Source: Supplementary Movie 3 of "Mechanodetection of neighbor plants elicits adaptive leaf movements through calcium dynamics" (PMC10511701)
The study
The authors touch Arabidopsis leaves gently, with a transparent tag standing in for a neighbour leaf or with a toothpick on leaf hairs (trichomes). They measure leaf movement and cytosolic calcium, and compare wild type with mutants.

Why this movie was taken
It looks at trichomes, the first cells to meet a neighbouring leaf. Trichomes at the tip of a leaf are touched very gently with a toothpick. The plant carries UBQ10pro::GCaMP3 (wild-type Col-0 background), a cytosolic calcium sensor: green, brighter when calcium rises. Single view from above through a fluorescence stereomicroscope, in the dark at 22 °C, 1 frame per second. The video plays at 6 x real time; the printed clock gives minutes and seconds, 00:00 to 01:13. In the matching measurements touch began at 30 s; the exact moments of touch in this movie are not stated. No scale bar in the frames.

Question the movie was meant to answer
Does cytosolic calcium change when trichomes are touched, and if so, where and when?

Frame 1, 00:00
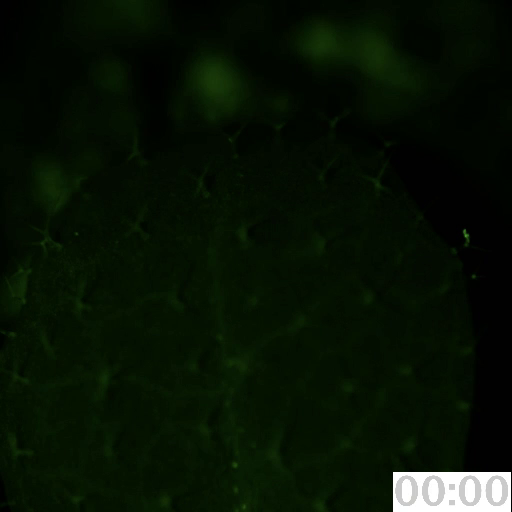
Before any visible touch, this leaf tip is at rest, with cytosolic calcium apparently low throughout. The blade gives only faint GCaMP3 signal, its veins slightly more. The trichomes, single giant epidermal cells, rise from the surface and overhang the margin as branched stalks, and most are only a little brighter than the blade. One hair on the side margin is already several times brighter than the rest. These starting differences may reflect cell shape, sensor abundance or autofluorescent walls rather than higher calcium, since a single-wavelength sensor is read by its change over time.

From other work, plant cells hold cytosolic calcium near 100 nM by pumping it into the vacuole, ER and cell wall space, so opening channels lets it rush in within seconds. The mature Arabidopsis trichome has a thick-walled upper part on a thin-walled base (PMC6695903), so its branches probably act as levers, concentrating a gentle push at the base and the ring of skirt cells around it, where membrane tension could open mechanosensitive channels.

The toothpick will stand in for a neighbouring leaf brushing the tip. The test is whether calcium rises in the touched trichome itself, in the cells at its base, or farther into the blade, and whether any rise stays local or travels. With UBQ10 driving the sensor broadly, all these cells should be able to report.

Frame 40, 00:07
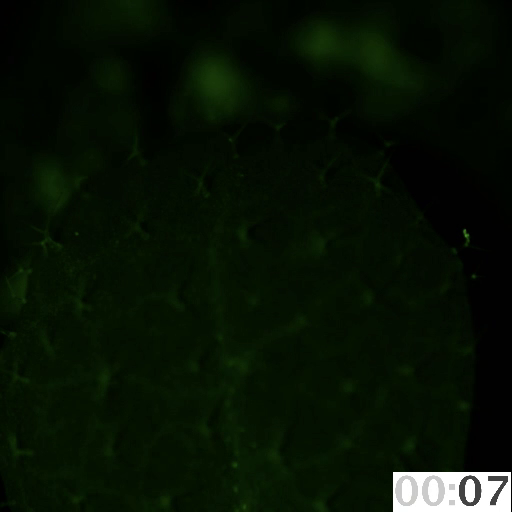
The leaf tip stays at rest through these seven seconds: no trichome, skirt-cell ring, vein or patch of blade shows a lasting rise in GCaMP3 signal, and no toothpick is in contact that can be seen. Cytosolic calcium therefore appears steady, presumably because pumps and exchangers are balancing a small leak of calcium inward.

The trichomes and veins keep the same slight excess over the blade. That steadiness fits sensor abundance, tissue thickness or wall autofluorescence better than an ongoing calcium transient, though a constant level cannot rule out a stably higher resting calcium.

The quiet also provides a short baseline. These cells are not firing spontaneous calcium transients large enough to see here, and illumination alone has not set one off, so a clear, localised rise after contact could more confidently be attributed to touch.

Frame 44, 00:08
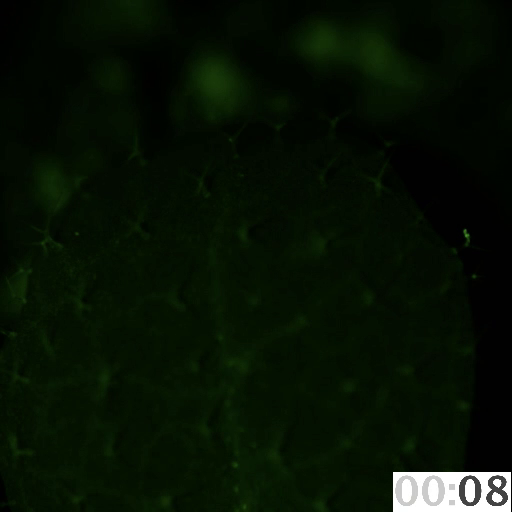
The leaf tip remains at rest over this second: GCaMP3 signal stays level in the trichomes, the cells around their bases, the veins and the blade, and no trichome bends or shows visible contact with a toothpick. Cytosolic calcium has therefore not risen detectably anywhere in view, including the margin trichomes that a neighbouring leaf would meet first.

One more second adds little beyond lengthening the baseline. It does matter for timing, because touch-evoked calcium rises in other plant tissues typically begin within a second or so of the stimulus. The lack of even a small, growing focus suggests that no effective mechanical stimulus has just arrived, although a change confined to a few cells, or too small for this dim signal, could be missed.

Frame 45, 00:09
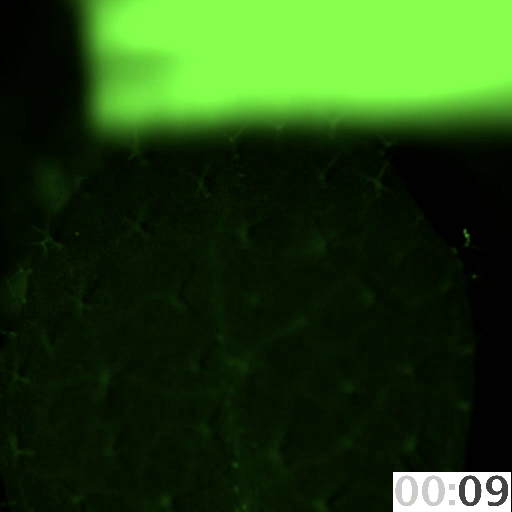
The leaf tip has not yet responded, although the stimulus has arrived beside it: the toothpick, autofluorescent and far out of focus, now lies across the space just beyond the tip. Its glare is wood, not GCaMP3, and it spills over the outermost trichomes, so their apparent brightening cannot be read as a calcium rise. Those trichomes keep the same positions and branch angles as a second ago, so no bending load has visibly reached their bases. The strong blur suggests that the toothpick is still at a different height from the trichomes, though a very light contact cannot be excluded.

Trichomes set back from the glare, the cells around their bases, the veins and the blade all hold their resting signal. Mechanosensitive channels have therefore probably not yet been engaged. The toothpick's approach and its extra light have set off no detectable calcium change in this first second, which makes this a useful pre-contact comparison.

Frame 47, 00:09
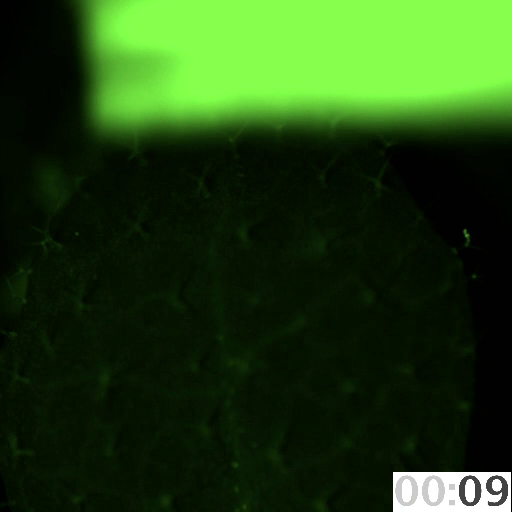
The leaf tip shows no new response. GCaMP3 signal is unchanged in the trichomes, the cells at their bases, the veins and the blade, and the trichomes beside the toothpick keep their branch angles. The clock still reads 00:09 and the movie was recorded at one frame per second, so this is probably the same exposure shown again. The unchanged signal therefore should not be counted as extra time in which the cells failed to respond.

The open question stays where it was: whether the toothpick has yet loaded any trichome. If a trichome had only just been brushed, channel opening and calcium binding to the sensor could still be too recent to show. The next true exposure will be the first to test for that, most reliably in base cells and blade clear of the toothpick's glare.

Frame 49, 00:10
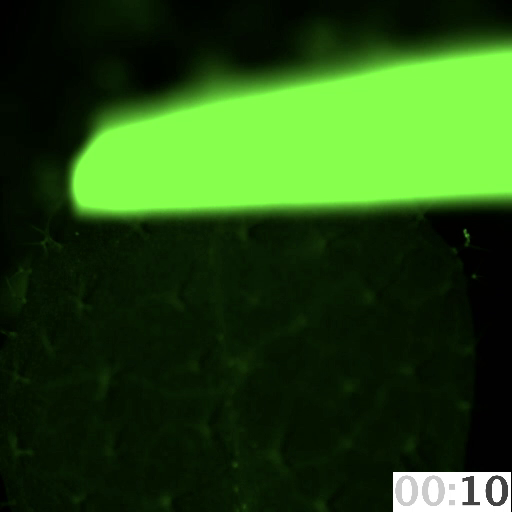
The toothpick now lies over the leaf tip, where its first mechanical load on the trichomes may be arriving, but the tissue still in view shows no calcium response. Its edges are much sharper than a second ago, so it has probably come down toward trichome height. It hides the outermost trichomes and their bases, so contact, bending and any calcium rise there cannot be judged.

The trichomes just clear of it keep their positions and branch angles, so the blade has not been visibly pushed or tilted. Their base cells, the midvein and the blade farther back stay at resting GCaMP3 signal; the faint lift in the blade beside the toothpick is best read as scattered light.

If channels have opened, then, calcium entry is either confined to the hidden cells or too recent to register. The informative moment will be when the toothpick lifts, or when signal spreads out from under it.

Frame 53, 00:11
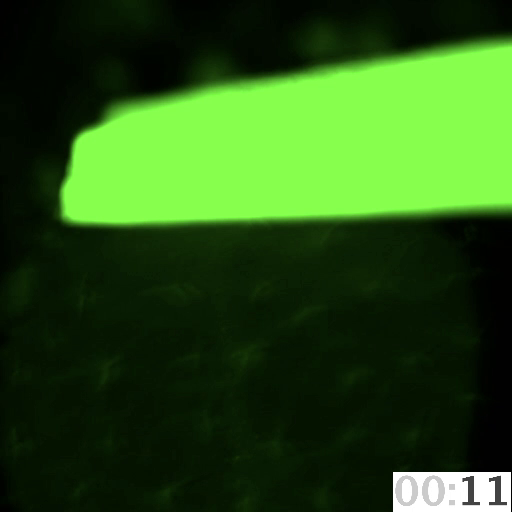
The leaf tip has very probably just taken its first clear mechanical load. Hairs and veins across the visible blade move together toward the tip, by roughly 2% of the blade's width, while the out-of-focus background appears to stay put. In the same second the margin and trichome bases lose their sharpness and short streaks at the hairs stand out. A push that catches the trichomes, tilting or drawing the flexible blade out of the focal plane, would do both; refocusing alone would not move the leaf apart from its background.

Force is therefore reaching well beyond the hidden trichomes, and bending stress at many bases could now open mechanosensitive channels. No calcium rise can be claimed yet: the streaks match blur from lost focus or movement, and the diffuse lift in the blade fades away from the toothpick, as scattered light would. No trichome base, skirt ring or vein brightens distinctly, though a small early rise could be lost in the blur or under the toothpick.

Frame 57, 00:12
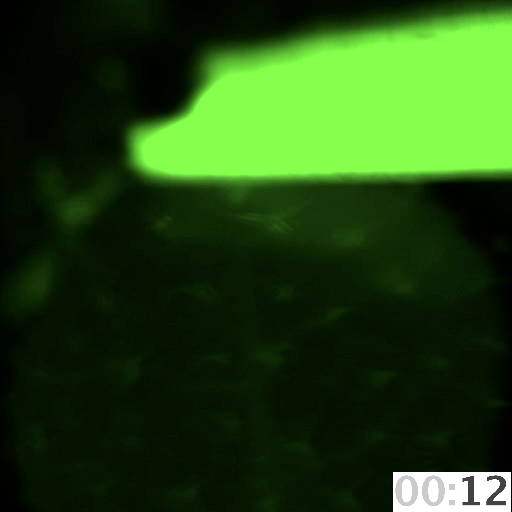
The leaf tip has now clearly been moved by the toothpick: the blade, with its trichomes and margin, shifts sideways by some 6-7% of its width while out-of-focus background structures stay put. This is a second, larger displacement after last second's, supporting contact. The toothpick is drawing back and looks more blurred, probably lifting, so the leaf may be dragged by snagged trichomes or springing back. Either would flex trichome bases.

No calcium rise can be separated from the toothpick's light. The uncovered distal blade is brighter, with brighter spots probably at trichomes, and it has a fairly distinct rear border. But the blade had been brightening ever since the toothpick arrived, and as the toothpick slides along, the blade it leaves dims while the blade beside it brightens. That tracking fits scattered light on a tilted surface better than calcium, whose rise should outlast the light. Channels near the flexed hairs may already have opened; the test is what remains bright once the toothpick has gone.

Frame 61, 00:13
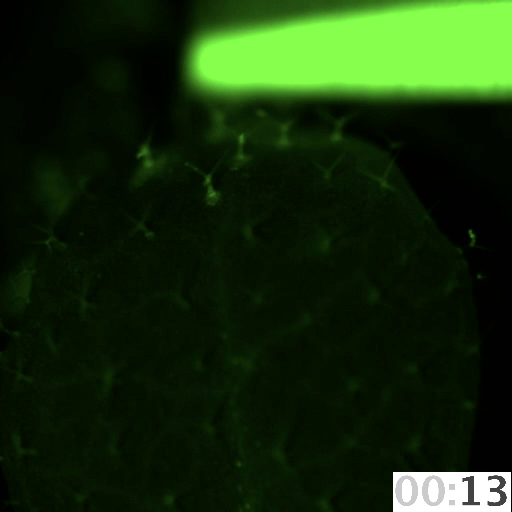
The touched leaf tip springs free as the toothpick pulls back, and its trichomes now give the first credible sign of a calcium response. The blade and its hairs return to focus with branches apparently intact, resting only about 1% of the blade's width from where they began, so the push was taken up mostly as elastic bending rather than obvious damage. The diffuse brightness over the distal blade vanished with the toothpick, so it was probably reflected or scattered light.

Hairs along the tip now stand out. The clearest, beside the midvein line, has a base more than three times its pre-contact GCaMP3 signal, and a small speckled disc around its foot suggests that skirt cells have already joined. One hair set farther back on the opposite flank nearly doubles its base signal, clear of the glare, while most similar neighbours stay dim. Bending at the base may have opened mechanosensitive channels, letting calcium into the thin cytoplasm around the vacuole. Glare still adds to the outermost hairs. The bright hair on the side margin was just as bright before contact, so it is not part of the response.

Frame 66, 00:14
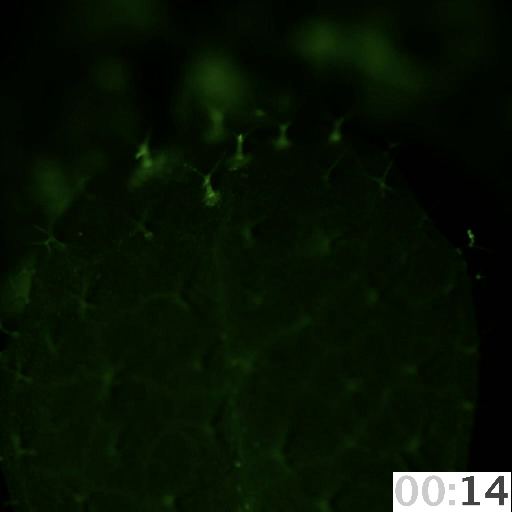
With the toothpick gone, a group of trichomes at the leaf tip keeps its GCaMP3 signal, which strengthens the case that touch raised cytosolic calcium in these cells. The hair beside the midvein, its neighbour toward the tip and several along the tip margin stay bright in stalk and base, while the blade edge and the hairs farther down the flank fade as the stray light disappears. Loss of glare should dim everything nearby, so the selective persistence points to the trichomes themselves. The small disc of skirt cells beside the midvein also persists, without widening in this second.

The signal favours the stalk and base over the branches, probably because bending stress and cytoplasm are concentrated there. Calcium may remain high for seconds because pumps clear it more slowly than channels admit it, and GCaMP3 also releases it with a delay. Two hairs set back from the tip join more weakly: the one on the opposite flank keeps its brighter base, and a faint disc lies around another between the midvein and the side margin. Most other hairs, the veins and the distant blade stay at rest.

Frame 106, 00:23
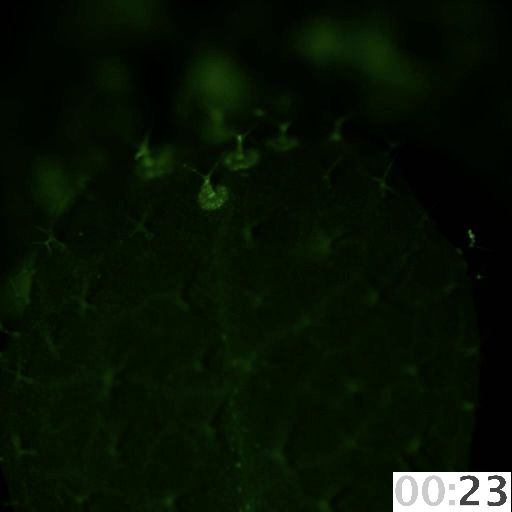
The calcium response is now spreading from the responding trichomes through the epidermis around them. At the hair beside the midvein, the small GCaMP3 disc of skirt cells widens about 1.8-fold in nine seconds, while its base and stalk stay bright; the stalks of other tip hairs have dimmed by about a quarter. At least two neighbours along the tip, and probably the hair on the opposite flank, develop similar skirts. Growth in a still leaf makes glare or focus an unlikely cause. In other work, flicking a single Arabidopsis trichome raised calcium at its base and then sent a wave concentrically outward (PMC8904797).

Because the discs keep growing after contact ended, cells are probably passing the signal on rather than all answering the same strain. Calcium-triggered release, signals through plasmodesmata or a wall-borne messenger are possible; this movie cannot separate them. The tip hair nearest the side margin fades without a disc, perhaps because it was bent less. Of the weaker hairs set back, the one on the opposite flank returns nearly to rest without a disc, while the faint disc around the other strengthens. Midvein and distant blade show no advancing signal.

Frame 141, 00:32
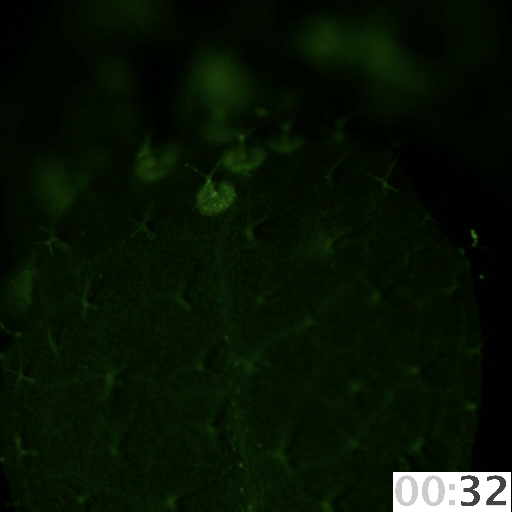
The calcium response keeps moving outward through the epidermis around the responding trichomes. At the hair beside the midvein, which is still in focus, the GCaMP3 disc widens by a little under a third in nine seconds. The edge facing away from the tip advances as fast as before, while the flanks slow somewhat, so the front has lost little pace. Its signal softens slightly, the stalk dims a little and the base falls, though to about three times its pre-contact level: pumps are probably beginning to clear calcium in the trichome while cells farther out are still being recruited.

A messenger diffusing outward or a relay renewed by each cell could both give this pace so far. The neighbouring discs also widen and their outer zones still brighten, while their trichomes dim. The discs approach each other but remain separate. The faint disc around the set-back hair grows as well.

The whole blade brightens by roughly a tenth as the leaf drifts slightly. With no front this is not clearly calcium, so the recognisable response is still local. The tip hair without a disc has faded most of the way.

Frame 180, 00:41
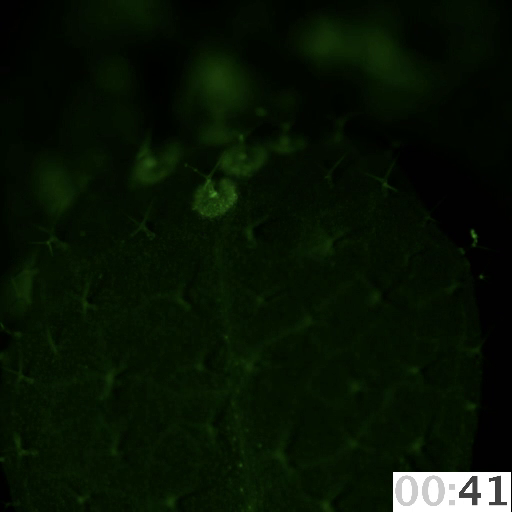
The calcium front is now clearly slowing while the centre becomes active again. Beside the midvein, the GCaMP3 disc widens by about 15% in nine seconds, and its edge advances at roughly half to two-thirds of its previous rate. That fits a messenger that weakens with distance. In other work, calcium waves from bent Arabidopsis trichomes also slow with time and are modelled as amino acids diffusing through the cell walls (PMC9586480); a relay that each cell renews only weakly could look similar.

From about 00:33, signal rises again at this trichome's base and nearly regains its first peak, while the stalk above stays level. The hair toward the opposite flank gains a brighter centre over the same seconds, and the tip neighbour starts a few seconds later. No toothpick is in view and the leaf is now still, so focus is an unlikely cause. The trichome foot or innermost skirt cells are probably starting a second calcium rise, perhaps as stores and channels recover.

The disc beside the midvein now almost meets its tip neighbour's. The faint disc around the set-back hair persists; most other hairs stay at rest, and midvein and distant blade show no advancing signal.

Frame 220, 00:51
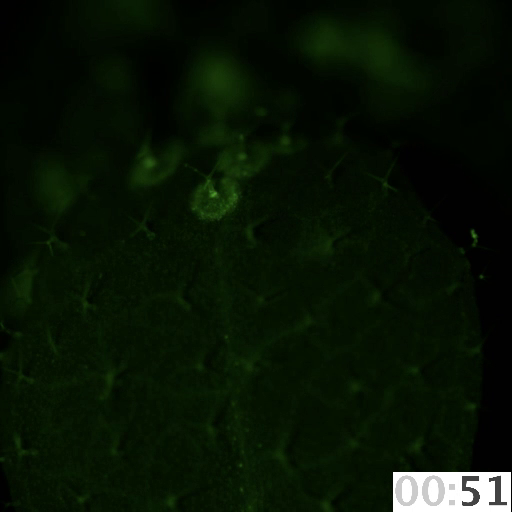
The calcium response is separating into an outer ring of still-active epidermis and a renewed centre at each responding trichome. Beside the midvein, the GCaMP3 disc widens by roughly another 10% in ten seconds, so the front is still advancing but more slowly than before. Behind it, the zone between rim and base dims, as expected if pumps and exchangers clear calcium from cells that responded first. The rim is speckled, probably because neighbouring cells respond unequally.

The bright base climbs further, past its first peak, and small bright centres also become distinct at the tip neighbour and the next hair along the tip, while the neighbour's disc fades. The leaf is still, so a second rise in the trichome base or innermost skirt cells, shared by several responding hairs, is much more likely than a focus effect. What triggers it is unclear, since no new contact is visible. The faint disc around the set-back hair keeps spreading, weakly. Most other trichomes stay at rest, and midvein and distant blade show no advancing signal.

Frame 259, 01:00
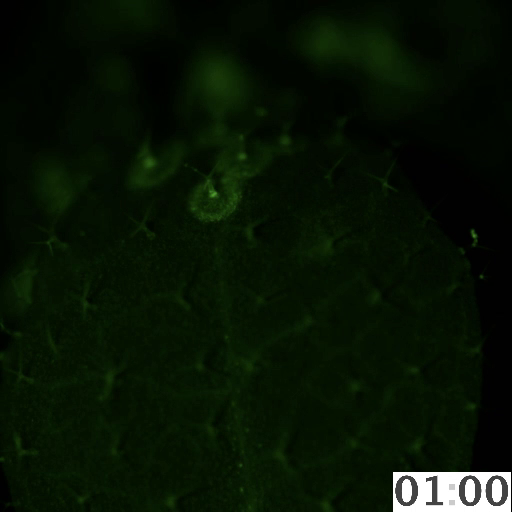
The epidermis around the responding trichomes is winding down its calcium response from the inside out, while the trichome bases stay active. Beside the midvein, the GCaMP3 disc widens by only about another 6% in nine seconds, and its rim dims slightly while the skirt zone behind it darkens further. Cells that fired first are thus probably clearing calcium faster than new cells are recruited, as expected of a weakening signal near its limit. The disc of the tip neighbour also fades into a faint outer arc and that of the opposite-flank hair has stopped brightening, though both lie out of focus.

The disc beside the midvein has met its tip neighbour's, with no flare where they meet, so the two weak signals do not visibly reinforce each other.

The base beside the midvein keeps its signal almost unchanged, and its tip neighbour's still gains slightly, so the second rise is a sustained plateau rather than a brief spike, perhaps held by continued calcium entry or slow removal. No new outward wave has left them. The set-back hair keeps its faint disc. Most other trichomes stay at rest, and midvein and distant blade show no advancing signal.

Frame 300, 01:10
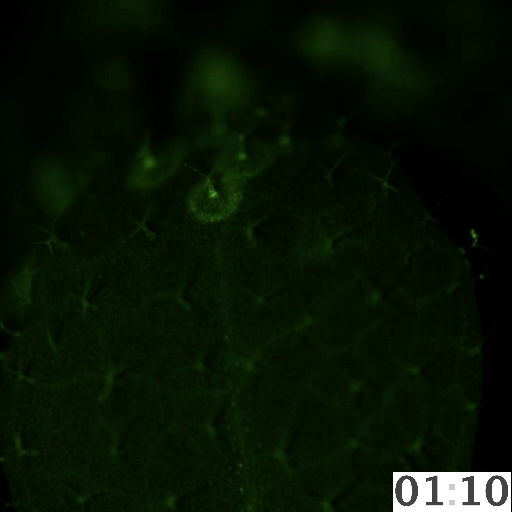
The epidermis around the responding trichomes is close to the limit of its calcium response. Beside the midvein, the GCaMP3 disc widens by only about 5% in ten seconds, near what I can measure, while the rim softens slightly and the faint arcs around its neighbours fade further. Outer cells are probably now recruiting few others, and pumps and exchangers are restoring rest more slowly than the signal first spread.

The trichome bases still hold their signal and launch no second wave. Either their renewed calcium is too weak to recruit neighbours, or the skirt cells are temporarily unresponsive; this movie cannot tell which. Around the set-back hair, the faint disc now dims at its centre as its edge still creeps outward, a weak copy of the rings at the tip.

Almost a minute after contact, the response remains local. Most hairs farther back show no rise, and midvein and distant blade no advancing front, unlike the vein-borne calcium waves known from wounded Arabidopsis leaves. That fits gentle stimulation without major damage. The blade as a whole is about a tenth brighter than before contact, much of it gained while the leaf drifted, so a weak diffuse rise cannot be excluded.

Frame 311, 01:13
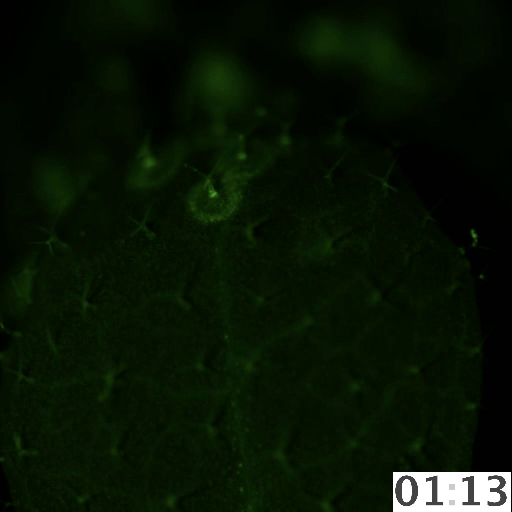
The epidermis around the responding trichomes has not visibly changed in these last three seconds. The GCaMP3 disc beside the midvein keeps its width, any softening of its rim is within frame-to-frame flicker, and the trichome bases stay bright. The front has therefore stopped or is creeping too slowly to detect, and the movie ends before calcium returns to rest, so the recovery time remains unknown.

Over the whole movie, cytosolic calcium rose in several tip trichomes, their skirt cells and, more weakly, two hairs set farther back within a few seconds of probable contact. It then spread through surrounding epidermis for most of a minute, slowing after the first twenty seconds or so, while the bases rose a second time. Midvein and distant blade never joined as a front, so a leaf-wide signal, if one exists, is either weak or slower than this recording.

The toothpick hid the contacts, so which hairs were actually bent is unknown, and this movie cannot show that every touched hair responds.

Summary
Trichomes act as touch sensors: a push on their stiff branches probably strains the base, opens mechanosensitive channels and lets calcium into the cytosol. GCaMP3 reported a quiet leaf tip until the toothpick arrived (00:09). Probable contact came at 00:10–00:12, when the toothpick covered the outermost hairs and the leaf was displaced twice (00:11 and 00:12). By 00:13–00:14 several tip trichomes had brightened in stalk and base, the clearest with a small disc of skirt cells already lit; two hairs set farther back responded weakly. By 00:23 calcium was spreading into the surrounding epidermis as discs, although the toothpick had gone. The disc beside the midvein widened about 1.8-fold between 00:14 and 00:23, kept much of its pace to 00:32, then slowed. From about 00:33 trichome bases rose again, passed their first peak in the clearest hair, and stayed bright. By 00:51 the zone between base and rim was dimming, leaving a ring, probably because pumps cleared calcium from cells that responded first. The front had almost stopped by 01:10. Midvein and distant blade showed no advancing front, and recovery was incomplete at 01:13.

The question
Yes: cytosolic calcium rose after probable touch, first in trichomes and their skirt cells within a few seconds (00:13–00:14), then in a widening zone of epidermis around them (clear from 00:23). The last frame, 01:13, shows a fading ring with active bases. The where and order are clear; the cause is only partly answered. The toothpick hid the contacts, its light obscured the first rise, and one plant without a mock approach cannot exclude other triggers. The quiet baseline, local response and continued spread after withdrawal strongly favour touch, and concentric calcium waves from flicked single trichomes are known from other work (PMC8904797). The movie does not identify the channels or calcium source. The blade brightened by about a tenth, partly as the leaf drifted, so a weak diffuse signal could be missed; in the study's tag-touch movie the wild-type tip brightens over many minutes, longer than this clip.

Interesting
The bases rose a second time, from about 00:33 in the clearest hair, without visible contact or a new wave. Stores may have recovered, or strain may have persisted, since the leaf stayed slightly displaced. I am confident of the rise, because the leaf was still, but not of its cause. Confocal imaging with a ratiometric sensor, plus channel blockers, would test this.

The front held much of its pace for about twenty seconds, then slowed and left a ring. This could mean a diluting messenger or a weakly renewed relay. In other work, waves from bent trichomes also slow, wall-diffusing amino acids acting on glutamate-receptor-like channels are proposed, and closing plasmodesmata did not change wound waves (PMC9586480). Front-speed measurements in wild type, such channel mutants and plants with blocked plasmodesmata could test this for touch.

Most hairs farther back moved with the leaf without responding, but one brightened briefly at its base alone and another grew a faint disc, while one tip hair brightened transiently without a disc. Direct bending may be needed, with a higher threshold for recruiting skirt cells than for the hair itself. Confidence is moderate; glare may have contributed to the tip hair. Force-calibrated bending of single trichomes would measure both thresholds.

